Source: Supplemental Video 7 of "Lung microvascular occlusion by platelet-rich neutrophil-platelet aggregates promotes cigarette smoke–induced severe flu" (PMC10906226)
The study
The authors expose mice to cigarette smoke or room air for 4 weeks, then give a mild intranasal dose of influenza A virus, and image the intact lung of live, anaesthetised, ventilated mice by multiphoton fluorescence intravital microscopy.

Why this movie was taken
It is a close view of neutrophils and platelets in the lung microcirculation of a wild-type male C57BL/6J mouse exposed to smoke, on day 4 after infection. Purple (pseudocolour) is FITC-dextran, a dye in the blood plasma marking the microcirculation; red is anti-Ly6G antibody, marking neutrophils; green (pseudocolour) is anti-CD49b antibody, used to mark platelets. Blood cells without label appear dark. Single panel, 2D time series, one field of about 8,600 µm². The white arrow gives the direction of blood flow. The printed clock runs from 0.0 to 4.2 min in the frames supplied. Scale bar 25 µm (from the matching figure).

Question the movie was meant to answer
How do neutrophils and platelets in the lung microvessels move and associate with one another over several minutes?

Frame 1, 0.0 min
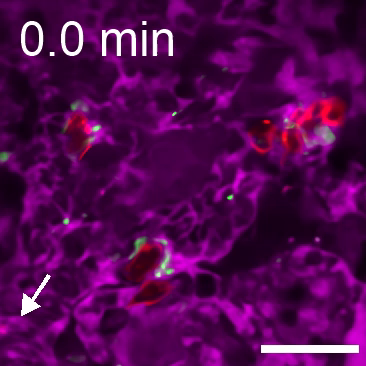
The lung's gas-exchange wall is a dense mesh of capillaries around air spaces, outlined here by FITC-dextran in plasma, with unlabelled blood cells as dark gaps and alveolar air probably accounting for the larger dark areas. Mouse lung capillaries are often narrower than a neutrophil, so neutrophils must deform to pass, and even healthy lungs hold a slow-moving, marginated pool. Platelets, only 1–2 µm across, normally slip through. In other inflamed vessels, activated platelets bind neutrophils, largely through P-selectin and PSGL-1, and the pairs can lodge and obstruct flow. The movie asks whether such contacts persist, grow or break up in a smoke-exposed lung four days after influenza.

Neutrophils and platelets are already associated at the start. Ly6G-positive neutrophils sit singly, as a neighbouring pair, and as a crowded group of several cells. One of the pair, about 10 µm long, carries CD49b-positive material along its flanks and upstream end, while its neighbour tapers downstream, as if squeezed by a capillary or drawn out by flow. Small isolated CD49b spots fit single platelets; the larger patches are probably aggregates, although CD49b also marks NK cells. One frame cannot show whether these cells are arrested, crawling or passing through.

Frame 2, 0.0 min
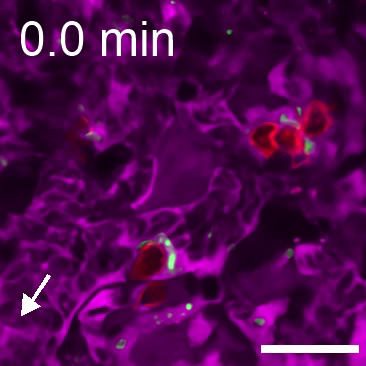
The large neutrophils and their attached platelets hold position while smaller, unattached platelets appear in different places, so over these few seconds (the clock still reads 0.0) the neutrophils behave as retained cells rather than ones carried by flow. The pair of Ly6G-positive cells stays at the same vessel site, and the upper one keeps its CD49b-positive cap on the upstream side and flank, now as brighter, more compact patches. Persistence there suggests adhesion, probably with platelets caught from oncoming blood, though a few seconds cannot separate firm arrest from slow transit.

A row of CD49b spots, probably single platelets, lies in a plasma-filled vessel beside the pair. That vessel was not in view a moment ago, so one view cannot tell whether these platelets are passing or held; the dye shows only an open, plasma-filled lumen.

The capillary outlines change throughout, so breathing has probably shifted the focal plane. That could explain the left neutrophil's near disappearance, the crowded group now resolving into about three rounded cells, and the lower neutrophil's blunter taper, which weakens my earlier squeezing interpretation.

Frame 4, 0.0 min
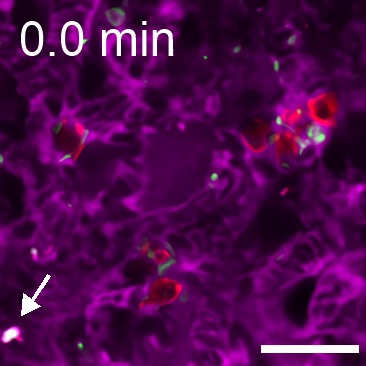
The neutrophils stay lodged at the same sites while the section through the tissue keeps shifting, so these seconds point to retention rather than transit. The single neutrophil lost from view earlier is back in place with CD49b-positive material along its edges, which fits a breathing-related change of plane better than detachment. The same effect probably explains why the upper cell of the pair now shows mainly a small Ly6G ring and a thinner CD49b-positive cap, and why the row of platelets beside it, along with that plasma channel, has vanished.

Its lower partner again draws out to a narrow tip on the downstream side, reviving deformation by a capillary or flow as a possibility, though a crawling cell's tail could look similar.

CD49b-positive material appears brighter and more extensive among the crowded neutrophils, consistent with platelets gathering between them, but a deeper or shallower view of an existing aggregate would look the same.

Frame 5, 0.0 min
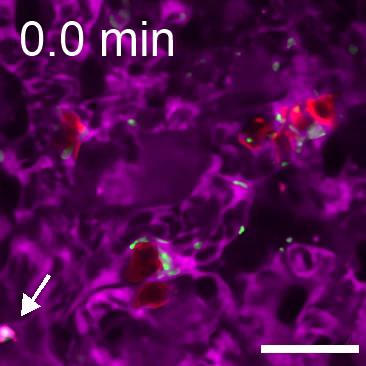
The upper neutrophil of the pair is still lodged with its platelets: its full Ly6G-positive body is back, with CD49b-positive material again along its top and its upstream flank. The return of nearly the same arrangement after it seemed to shrink to a small ring supports a stable neutrophil-platelet contact, viewed at depths that change with breathing. The flank aggregate lies between the neutrophil and a dye-filled capillary junction just upstream, where oncoming platelets could be caught. Plasma dye also lies downstream, so the site is not shown to be sealed, though dye alone cannot prove flow.

Isolated platelets again occupy new places in the upstream capillaries, consistent with continued traffic.

The lower neutrophil has lost its narrow tip again, so depth explains that shape better than repeated deformation. Likewise, CD49b signal in the crowded group is now duller and less compact, weakening my earlier suggestion that platelets were gathering there.

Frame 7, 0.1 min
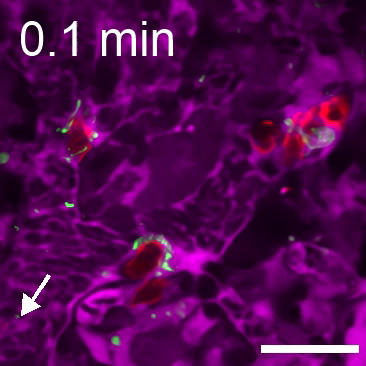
The upper neutrophil of the pair stays lodged and keeps its platelet coat. CD49b-positive material now forms an almost continuous arc over its top and upstream flank, broken into roughly platelet-sized pieces, which supports several adherent platelets. The arc could be growing, but after so few seconds a fuller section through an existing coat is as likely.

The single neutrophil also keeps its place and now shows thin CD49b-positive strands along its edges, possibly platelets stretched by flow or seen edge-on. Among the crowded neutrophils, the CD49b material resolves into a rounded, rather faint outline several micrometres across, so an NK cell competes with a platelet aggregate there; in mouse liver the same marker labels NK cells as rare, larger and fainter bodies than platelets (PMC3176312).

Isolated platelets elsewhere still turn over, but CD49b spots in the vessel below the pair lie at similar places across successive views, so those platelets are probably adherent or in very slow plasma.

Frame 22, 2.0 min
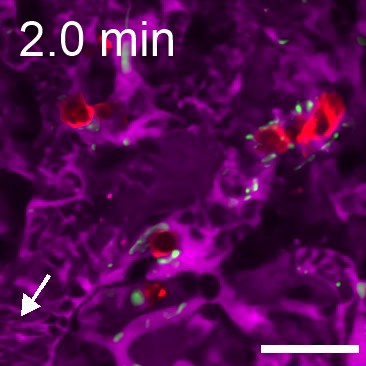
By the 2.0 min mark, the upper neutrophil of the pair is still in the same vessel region with platelets attached, so the contact lasts well beyond a passing collision. The cell has rounded up and sits several micrometres further from its lower partner, toward the upstream junction. Crawling could do this, but a tissue shift or change of plane could too. Its CD49b-positive coat now forms a strand trailing downstream and a clump facing the junction, so the coat has rearranged rather than clearly grown.

Platelet association looks broader elsewhere. CD49b-positive spots and strands now fringe the outer neutrophil of the crowded group, which was bare before and has carried them since about 1.0 min, suggesting new platelet capture. The formerly single neutrophil has had a Ly6G-positive neighbour since then, either a recruit or a cell previously out of plane.

The lower neutrophil appears small and patchy beside a smooth CD49b-positive body about 4 µm wide, probably a platelet aggregate or part of an NK cell. The vessel below remains dye-filled, so complete local blockage is not shown.

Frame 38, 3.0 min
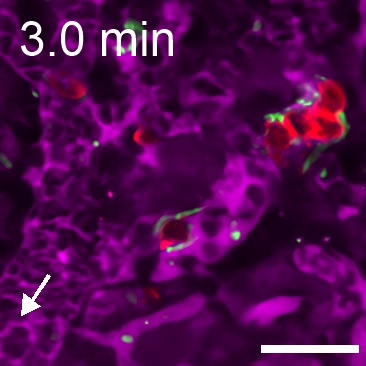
The upper neutrophil of the pair is probably crawling upstream with its platelets attached. It now lies about 16 µm from its lower partner, against about 13 µm a minute ago, while that partner and the vessel below keep their places, which favours crawling over the tissue shift I had kept open. A bright Ly6G-positive knob persists at its downstream pole, where a crawling neutrophil's tail would be. CD49b-positive strands run along both flanks, one reaching upstream, so the coat has rearranged again, perhaps tethered to the vessel wall. Just upstream, at least one rounded unlabelled cell has stayed put for several seconds in dye-filled plasma, suggesting locally slow flow rather than proven blockage.

The crowded group remains packed, at least four cells, and has clearly gained platelets: CD49b-positive beads now cover its flanks, and their area has grown about 1.6-fold since 2.0 min and more than threefold since the start, without a matching rise elsewhere. That fits platelets being caught by neutrophils or by platelets already there.

The two formerly adjacent neutrophils have both left their earlier site and lie about 20 µm apart, one now at the air-space border, consistent with crawling if they are the same cells, and carry little CD49b. The lower neutrophil's CD49b-positive body has broken into smaller pieces and strands at some depths, so platelets now seem likelier there than an NK cell.

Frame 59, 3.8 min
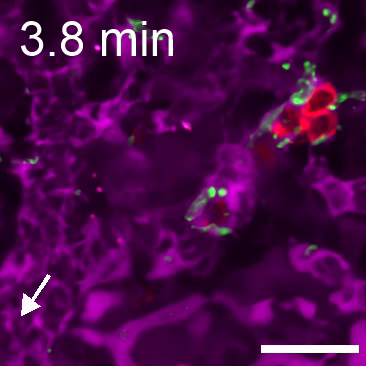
The upper neutrophil of the original pair is moving upstream through the wide vessel and carrying its platelets with it. It has advanced roughly 10 µm against the marked flow since 3.0 min, while the lower neutrophil stays in place, so this is too far for tissue shift. The pace is uneven: it gained only about 2 µm up to the start of the 3.7 min views, then most of the rest within about 9 s. The slow part fits integrin-dependent intravascular crawling; the late burst, tens of micrometres per minute, is fast for crawling, so local flow or a pull on its platelet strands may help. A Ly6G-bright knob at its downstream pole at several depths fits a uropod. CD49b-positive clumps and strands move with both flanks, which weakens my earlier suggestion of wall tethering.

The crowded group is still held in place. CD49b-positive beads and strands reach farther from its upstream side at most depths, but their total area is no larger than at 3.0 min, so the platelets may be rearranging or stretching rather than still accumulating. One dim neutrophil lies at its downstream edge, toward the approaching cell.

The lower neutrophil appeared as a full rounded cell at one depth moments earlier, so its earlier patchiness reflected the plane. Only small CD49b spots lie near it now.

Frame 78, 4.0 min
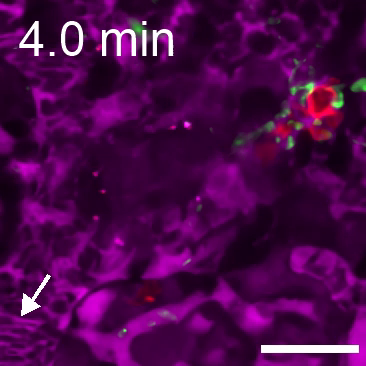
The platelet-coated neutrophil has moved on upstream and run into the crowded group. Between 3.8 and 3.9 min its distance from the lower neutrophil widened from about 28 to 37 µm in some 4 s, over 100 µm/min, while the group held its place. That is too fast for ordinary crawling, so a partial release, a local reversal of flow or a pull by platelet strands probably contributed. Its CD49b-positive coat first approached as a separate clump, then became continuous with the group's own strand, leaving a fine tail downstream; platelet material may thus tie the cells together. Only a small Ly6G-positive knob marks the cell body beside the coat after that, so the meeting of the coats is clearer than the cell's own fate.

Unlabelled blood cells, probably mostly red cells, now fill the vacated channel, often drawn out into streaks as if moving during the scan, so the vessel did not become sealed.

A different neutrophil with CD49b spots shot through capillaries on the far downstream side of the field in about 2 s, covering roughly 10–24 µm between successive views. It was carried by blood, against the marked arrow, so flow does not follow that direction in every segment. Platelet-bearing neutrophils can therefore circulate as well as lodge. The lower neutrophil remains, seen whole and elongated moments earlier with a small CD49b-positive clump beside it.

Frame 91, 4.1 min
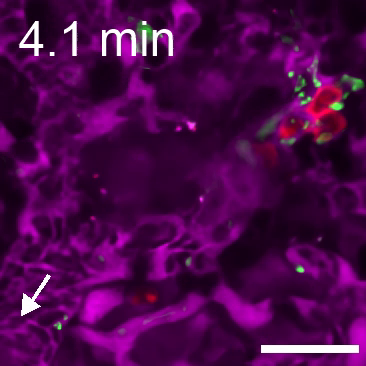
The crowded group has probably gained the platelet-coated neutrophil. An additional Ly6G-positive cell, partly wrapped in CD49b-positive material, now shows at the group's downstream edge at the depths that include it, just where the moving coat came to rest. No such cell was visible there at comparable depths before the coat arrived. Identity is inferred, because the body was poorly seen during the last few micrometres.

Blood keeps moving through the vacated vessel: dark cells at the former site are still drawn into streaks at several depths, as expected of moving red cells. Small CD49b-positive pairs also come and go in the downstream capillaries, which fits passing platelets.

The other group members stay anchored, at least four of them here, with CD49b-positive beads upstream and a clump at the outer edge. The downstream strand is faint now but was sharp moments earlier, so this is depth, not platelet loss.

The lower neutrophil also holds its place. When it is seen as a whole cell, it again has a compact CD49b-positive clump on its downstream side, so this contact recurs across breaths. Platelets in the vessel below still occupy similar sites, suggesting local retention without loss of the dye-filled lumen.

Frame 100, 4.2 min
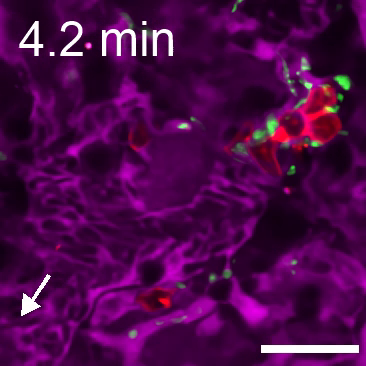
The crowded neutrophils end the movie still anchored with their platelets, while blood keeps moving through the vessel the platelet-coated neutrophil vacated. Dark blood cells there are again drawn into streaks.

This depth shows at least five Ly6G-positive cells in the group. Two at the downstream edge are drawn out, one tapering over about 10 µm, as in crawling or squeezing. CD49b-positive clumps lie between and upstream of the cells. The tapered cell was dimly present before, so depth explains its clearer view. The outermost one was not there at 3.8 min and is most likely the neutrophil that moved up the vessel and joined.

The lower neutrophil also stays. Its downstream CD49b clump was visible moments earlier but is absent now, with a spot near its upstream edge instead, so its platelet contact is small or intermittent. The separate neutrophil at the air-space border has kept that place at suitable depths since about 3.0 min, with CD49b spots beside it only at times, so it is a retained cell rather than a new arrival.

Over four minutes, then, neutrophil-platelet association ranged from a coated neutrophil that moved and probably joined others, to a lasting aggregate, to a platelet-bearing cell swept through in seconds. Complete local blockage, and any effect of smoke, remain unproven here.

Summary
Lung capillaries hold neutrophils that can adhere, crawl and gather platelets while plasma and red cells pass around them. The movie samples about 5 s each near 0, 1, 2 and 3 min, then runs almost continuously from 3.7 to 4.2 min. At 0.0 min, three neutrophil sites already carried CD49b-positive material, most of it probably platelets. By 2.0 min, the upper neutrophil of the pair had rounded up with its coat rearranged. It crept upstream, against the marked flow, by only a few micrometres per minute until 3.7 min, then accelerated. By 3.9 min its platelet coat had reached the crowded group and joined the strand there, and from 4.0 min an extra Ly6G-positive cell lay at the group's downstream edge, so it most likely joined the group. Its vacated channel then held streaked, apparently moving blood cells. The crowded group stayed anchored throughout. Its CD49b-positive fringe more than tripled in area by 3.0 min, mostly after 1.1 min, then levelled off, probably through platelet capture. The lower neutrophil also stayed, with intermittent platelet contact. The neutrophil standing apart gained a neighbour by about 1.0 min; by 3.0 min both had left that site, and the one then at the air-space border remained there to the end. At 3.9 min another platelet-bearing neutrophil was swept through nearby capillaries in about 2 s. Changing depth limits cell and platelet counts.

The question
Neutrophils and platelets associate for minutes, but in more than one way. A single neutrophil can move with attached platelets and apparently join a lodged cluster, while that cluster collects platelets in place; another complex was seen in free flow. Isolated platelets meanwhile pass through or linger in the vessels. The movie answers the question partly. Views at 0.0 and 2.0 min show lasting contacts, those from 3.0 to 3.9 min show upstream movement and the meeting of the coats, and those at 4.0 and 4.2 min show the enlarged cluster. The moving cell's body was poorly seen during the last few micrometres, nearly a minute is unseen between early bursts, the image plane shifts, CD49b is not platelet-exclusive, and one field without an air control cannot show a smoke effect or complete obstruction.

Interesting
1. The platelet-coated neutrophil covered about 20 µm upstream in some 13 s from 3.7 to 3.9 min, about 90 µm/min on average, after minutes of slow creeping. Slow crawling may have given way to a partial release, with a local flow reversal or a pull by platelet strands carrying it to the cluster. I am confident of the movement, fairly confident that it joined, and unsure of the force. Fast volumetric tracking with measured flow direction, and Mac-1, LFA-1 or P-selectin blockade, would test this.

2. CD49b-positive strands several micrometres long border the neutrophils, notably at 2.0 and 4.0 min, and one linked the arriving cell's coat to the cluster at 3.9 min. They could be flow-stretched platelets, or platelets strung along von Willebrand factor, fibrin or extracellular DNA. The strands are clear, but their composition is unknown. Staining for CD41, von Willebrand factor, fibrin and DNA, plus DNase treatment, would separate these.

3. Dye beside the lower neutrophil brightens about every six to seven frames late in the movie, roughly every 3.5 s by the clock, with slight wall movement, while the vessel below stays dye-filled from about frame 23. Ventilation sampled at the frame rate is likeliest; pulsed plasma filling is possible. Ventilation-gated imaging or a brief pause would distinguish them.

